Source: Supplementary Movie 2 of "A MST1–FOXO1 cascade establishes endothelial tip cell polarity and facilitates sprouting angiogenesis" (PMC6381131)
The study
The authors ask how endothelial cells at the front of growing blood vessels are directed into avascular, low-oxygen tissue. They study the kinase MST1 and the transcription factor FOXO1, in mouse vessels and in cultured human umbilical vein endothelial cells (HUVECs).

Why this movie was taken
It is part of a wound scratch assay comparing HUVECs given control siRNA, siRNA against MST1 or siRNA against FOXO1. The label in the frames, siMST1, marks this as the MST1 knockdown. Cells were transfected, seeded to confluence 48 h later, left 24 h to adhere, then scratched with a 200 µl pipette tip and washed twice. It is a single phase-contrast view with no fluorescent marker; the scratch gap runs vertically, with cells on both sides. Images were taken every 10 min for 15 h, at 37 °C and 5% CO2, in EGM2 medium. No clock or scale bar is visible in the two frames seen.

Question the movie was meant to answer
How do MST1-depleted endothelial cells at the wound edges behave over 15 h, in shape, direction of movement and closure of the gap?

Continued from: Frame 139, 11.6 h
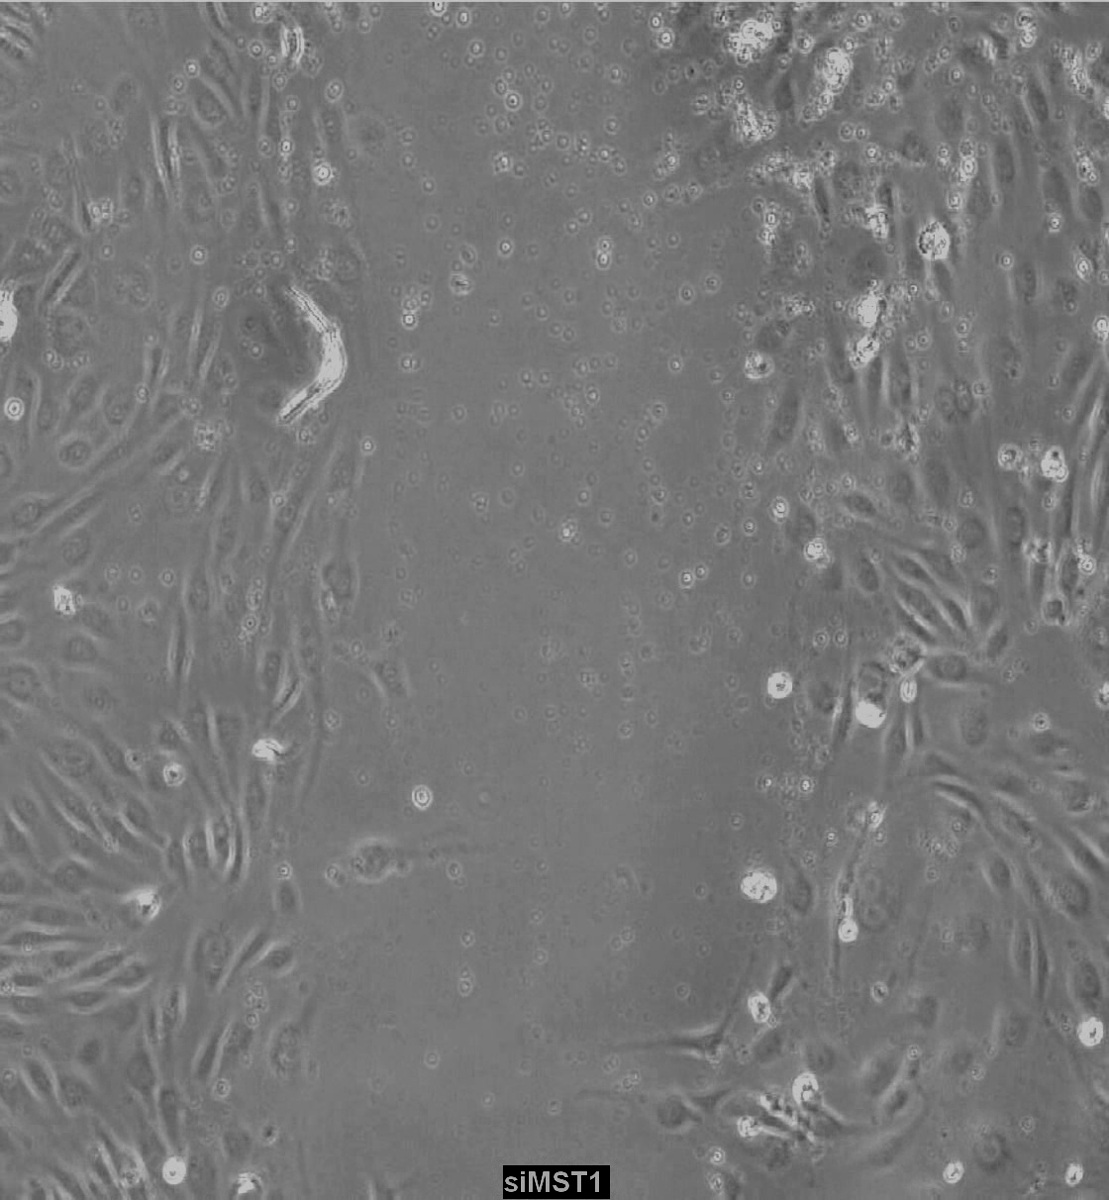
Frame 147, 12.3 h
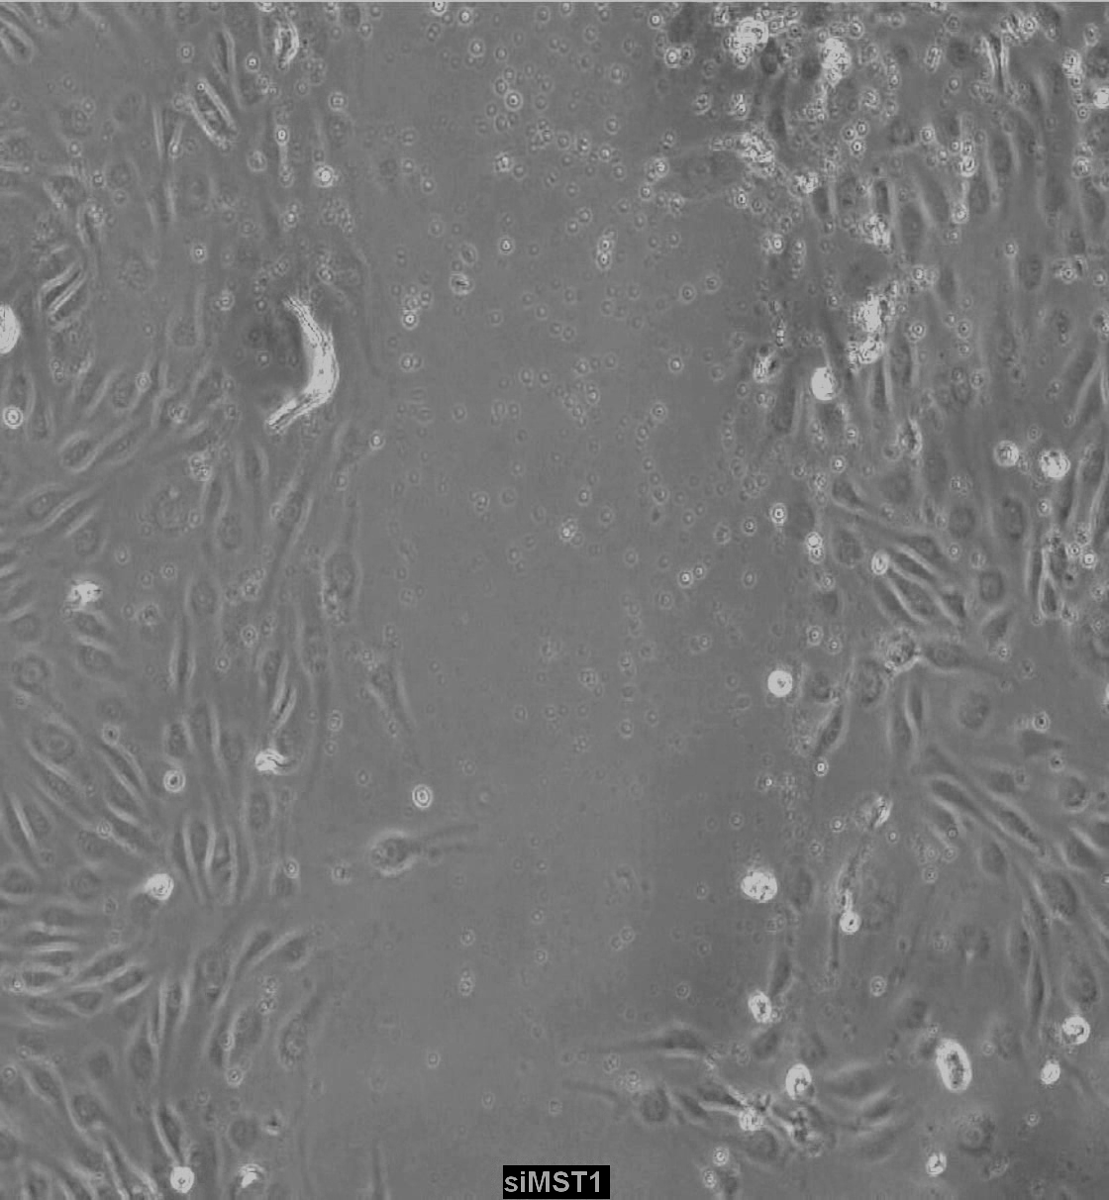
The MST1-depleted edge cells are now bringing more of their bodies into the gap behind established protrusions, still one by one. On the strip side, the lower cell's body moves forward again and its trailing end draws in, while the process tip stays nearly in place and its base broadens. Body and front are therefore closing up, probably because front adhesions hold while actomyosin contraction and rear release bring the nucleus forward. The newly turned cell above instead grows a thin process along the wound with little advance, so its gap-directed polarity is not stable.

Opposite, the bottom cluster's leading cell becomes a clear spindle pointing into the gap, and the cell below it also shifts its body forward, correcting the mostly protrusive behaviour I noted at 11.6 h. Above the fan, one cell lengthens obliquely toward the gap, and near the upper end a flat cell lies ahead of the debris it has been dragging, but the fan itself barely advances.

Behind the cluster, a flat cell rounds up where it lay by 12.1 h into a bright oval with a dark central bar, most likely a mitotic cell with aligned chromosomes. A refractile body travelling along this margin is probably loose. The gap remains wide.

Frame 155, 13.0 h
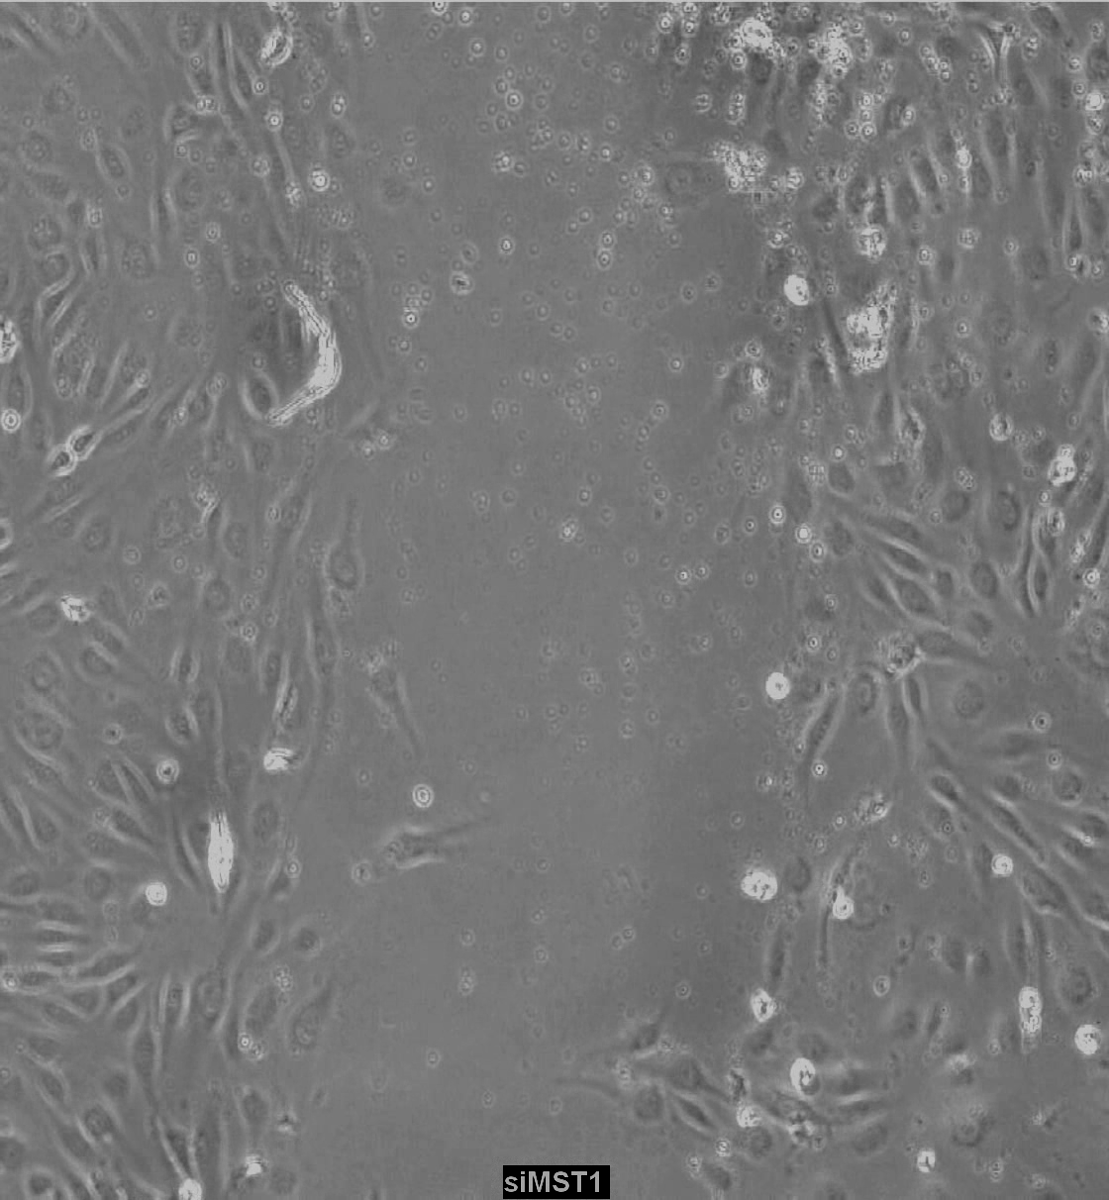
The MST1-depleted edge cells keep advancing and turning independently, while the sheets behind them keep dividing. On the strip side, the lower cell's body moves forward again while its front extends a little and broadens. A tapered tail remains behind it, fitting traction at new front adhesions with rear release lagging. The cell above lengthens its process obliquely, mainly along the wound, so that turn persists.

Opposite, the bottom cluster's leading cell compacts as its body moves forward along its thinning process, then points more obliquely. Its process therefore shrinks partly because the body catches up. A second cell moves up behind it, the cell below keeps its thin process in the gap, and the cell beneath the fan lengthens mostly along the margin.

Far behind the strip-side edge, a spindle cell thickens and pinches into a refractile pair by 13.0 h, fitting cytokinesis. The bright oval behind the cluster flattens by 12.5 h into two adjoining low-contrast bodies, favouring division. Nearer the strip-side edge, an attached spindle cell becomes intensely refractile between 12.5 and 12.6 h without leaving its place, so it has contracted sharply, perhaps through injury or early death. The gap remains wide.

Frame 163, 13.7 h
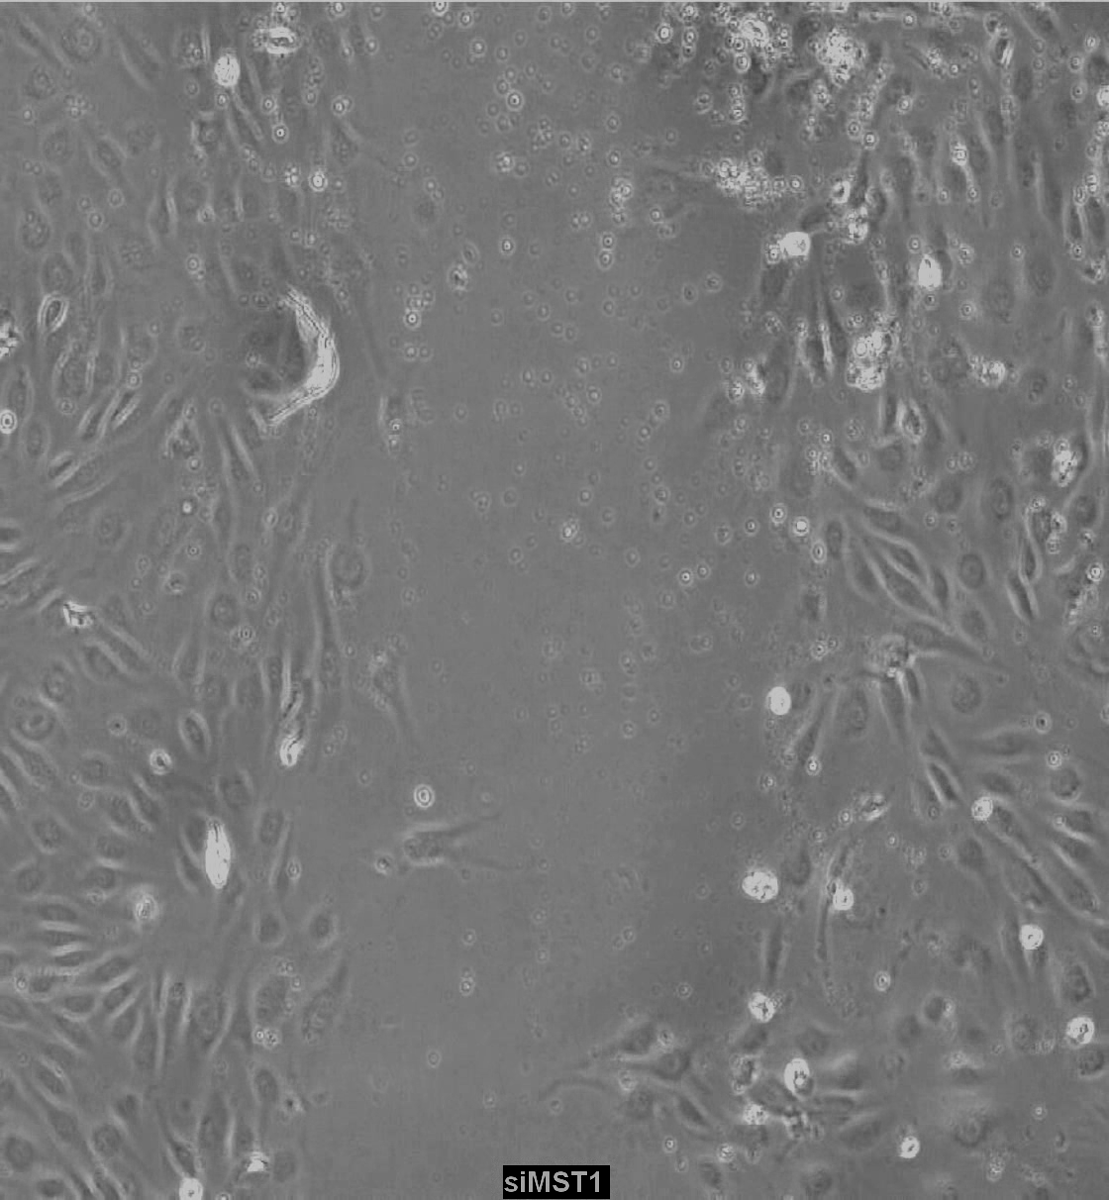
The MST1-depleted edge cells continue to advance as individuals, and the most persistent one now splits its front. On the strip side, the lower cell's body and tail both shift forward, so the lagging rear I noted at 13.0 h is being released. Its front forks into two tapered processes, one still pointing into the gap and a new one angled lower, probably through competing sites of actin protrusion. The cell above shortens its oblique process with little net movement. Beside the strip, a debris-bearing edge cell appears to shift slightly into the gap but lies along the wound.

Opposite, the bottom cluster's leading cell extends an oblique process toward the gap from its advanced body, and the second cell closes up behind it, the nearest approach here to a leader with a follower. A thin process from the cell below reaches slightly farther. Near the upper end, the flat cell ahead of the dragged debris keeps its forward position. The fan still holds its position.

Far behind the strip-side edge, the refractile pair flattens into two separate spread cells, completing that division. A bright body crossing behind the opposite margin moves too fast for crawling. The gap remains wide.

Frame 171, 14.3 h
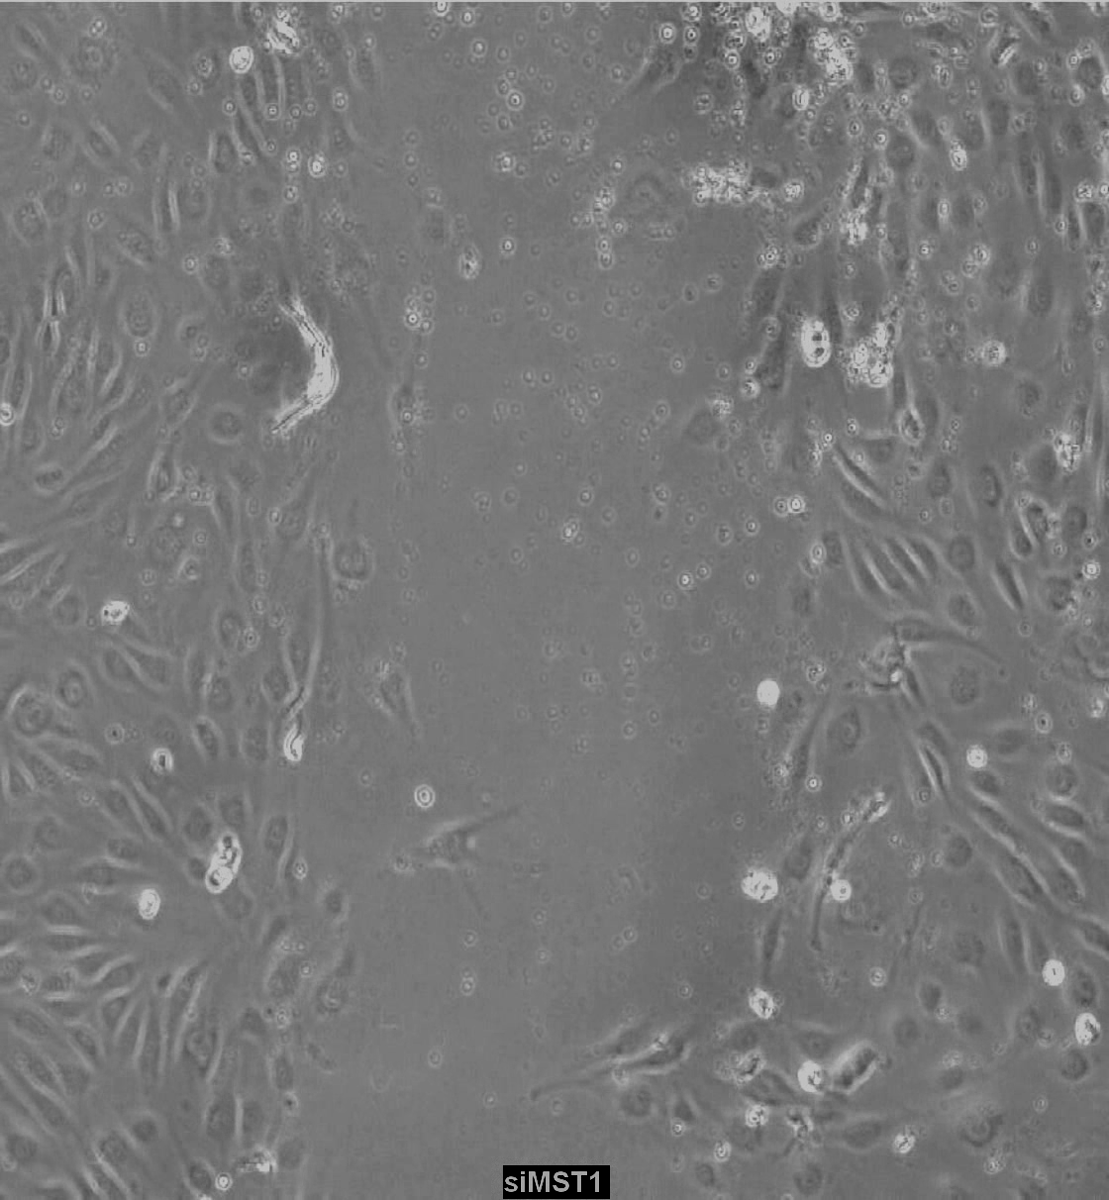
The MST1-depleted sheets are still proliferating while edge cells advance singly. Behind the upper part of the margin opposite the strip, a spindle cell thickens from 13.9 h and rounds in place into a bright oval with dark internal bars by 14.3 h. This stepwise change fits mitotic rounding, with the bars possibly chromosomes. Near the bottom cluster, a flat cell thickens into an elongated bright body by about 14.2 h and may be entering division too. On the strip side, the attached spindle that had contracted shortens and swells into rounded, dark-centred lobes by 14.3 h, which fits blebbing and probable death better than mitosis.

At this edge, the lower cell's body moves forward again. Its gap-directed branch lengthens, while the lower branch fades and another thin process grows mainly along the wound, so protrusion still competes between sites.

Opposite, the bottom cluster's leading cell extends its process to become the farthest-reaching tip on this margin, and the second cell narrows into a refractile spindle alongside it. Higher up, flat cells become visible at the gap near debris, suggesting spreading. The fan still holds its position, and the gap remains wide.

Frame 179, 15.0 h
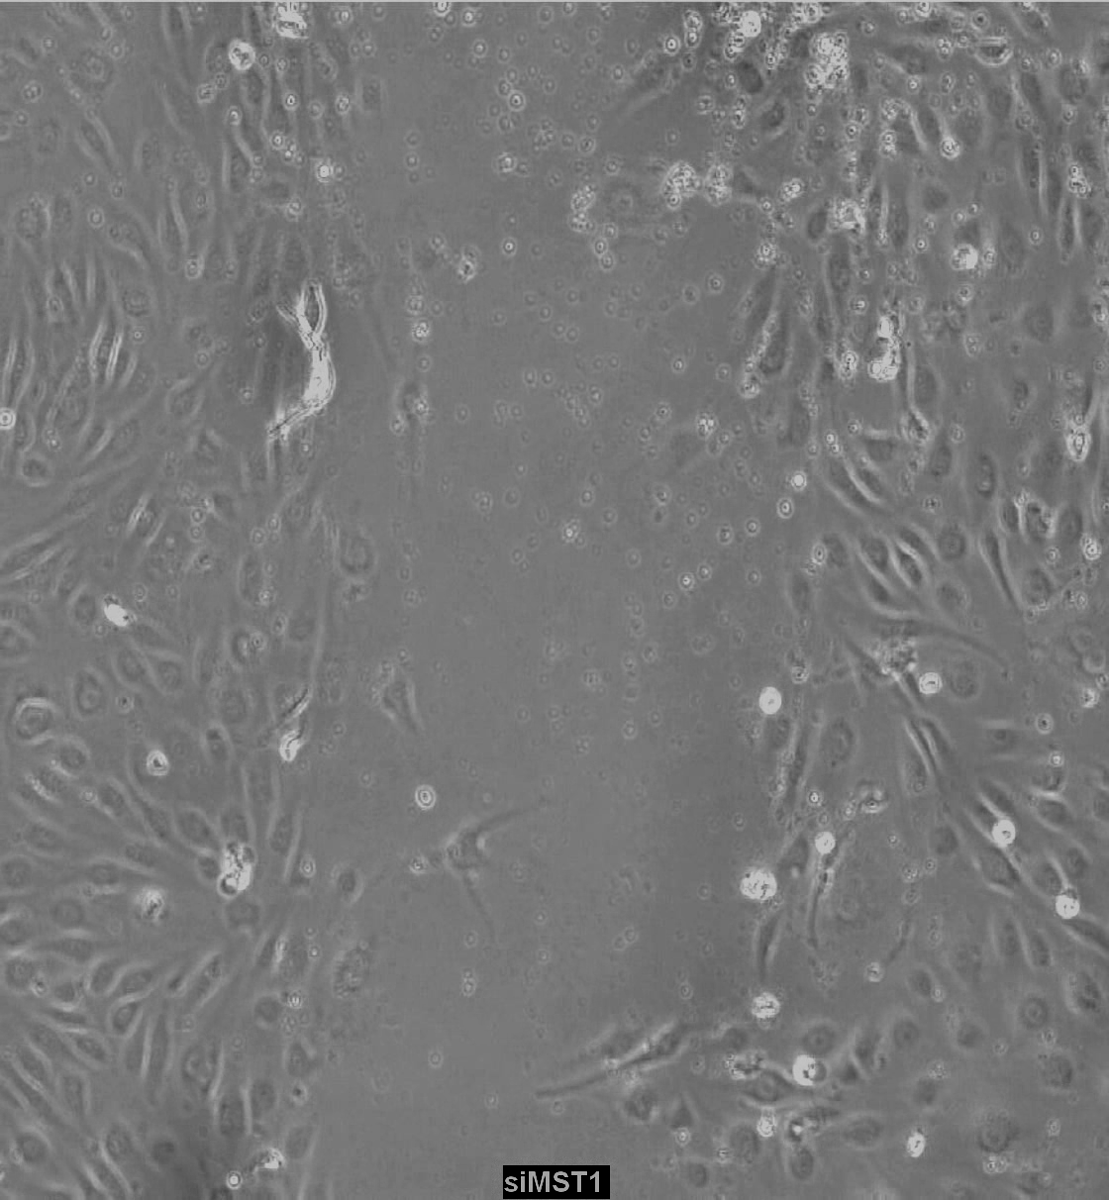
MST1-depleted cells end the 15 h still dividing and exploring singly, with the gap wide open. Opposite the strip, the bright oval with dark bars splits by 14.5 h into two flatter cells with a bright boundary between them, completing cytokinesis. Near the bottom cluster, the elongated bright body also becomes two flatter cells by 14.5 h, fitting cytokinesis and re-adhesion. The lobed strip-side cell instead turns into an irregular granular clump, as expected if it was blebbing and dying.

The lower strip-side cell advances slightly and extends its gap-directed process, but its other main process also lengthens along the wound, so neither front has won. The newly turned cell above it also stands alone in the gap. Opposite, the bottom cluster's leading tip and the fan hold position.

MST1-depleted cells can therefore move and divide, but their advance is patchy, turning and poorly followed. The matched control-siRNA sheets have met across nearly all of their gap by this time, while this one has narrowed by only about a fifth to a quarter. That difference fits weakened gap-directed polarity after MST1 loss, although one field per condition cannot exclude differences in starting alignment or scratch damage.

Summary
Endothelial edge cells normally turn lost neighbour contact into polarity: actin protrusion grips the substrate, actomyosin draws the body forward, and junctions recruit followers. Here siRNA depleted MST1, which in neurons and T cells promotes nuclear FOXO (PMC2776980). In VEGF-treated HUVECs, FOXO1 drives tip-cell genes (PMC10914484).

Over the first 2 h the sheets barely moved, as in the control movie, and most edge cells lay along the wound. Single cells angled toward the gap by about 3.2 h, and protrusions appeared at several sites by 5.6 h. On the strip side, one cell sent out a long process from about 5 h, edged forward from about 9 h and moved faster after 11 h, then forked at 13.7 h. A second cell left the edge by 10.4 h. Opposite, a few cells from the bottom cluster and one debris-coated cell near the upper end moved into the gap. At least eight likely divisions occurred behind the edges, yet the gap stayed open.

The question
MST1-depleted cells attach, spread, divide and move, but advance singly and close little. The gap lost about a fifth to a quarter of its area in 15 h. The matched control lost about half by 8 h and nearly all by 15 h; the siFOXO1 field lost about 60%. Near the margins, roughly 70–90% of cell texture lay within 30° of the wound axis here, against about 5–25% in the control. The 0.0, 9.1, 12.3 and 15.0 h frames show the behaviour best. This fits weakened gap-directed polarity with motility and division retained. It does not prove it: each condition is one field, this sheet was already aligned along the wound when first measurable, this scratch left more debris, and neither polarity nor knockdown was read out. No hypoxia is described, and in normoxic HUVECs an MST1/2 inhibitor hardly changed FOXO1 return to the nucleus (PMC10914484), so the movie cannot say whether MST1 acts through FOXO1 here.

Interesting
1. Two strip-side cells separate from their sheet, one from about 10.4 h, the other keeping competing processes (13.7–15.0 h). Weak junctional coupling or unstable front selection could explain this. I am confident of the separation, but not of its cause. Imaging VE-cadherin, a Rac activity sensor and Golgi position in control and knockdown cells would test it.

2. The farthest outgrowths opposite the strip come from beside the scrape-damaged bottom cluster (5.6–15.0 h) and from the debris-laden upper end (8.3–15.0 h). Damage may free cells from neighbours or release local signals, or these cells may simply have had more room. Confidence is low. Comparing scratches with barrier-removal gaps, with and without ATP-receptor blockade, would separate these.

3. Alignment along the wound persists on both margins for 15 h, while control edge cells lie obliquely or across it. Packing order may restrain migration, or MST1 loss may prevent reorientation. I am fairly sure of the pattern and unsure of its cause. Tracking both genotypes on substrates patterned parallel or perpendicular to the gap would test this.

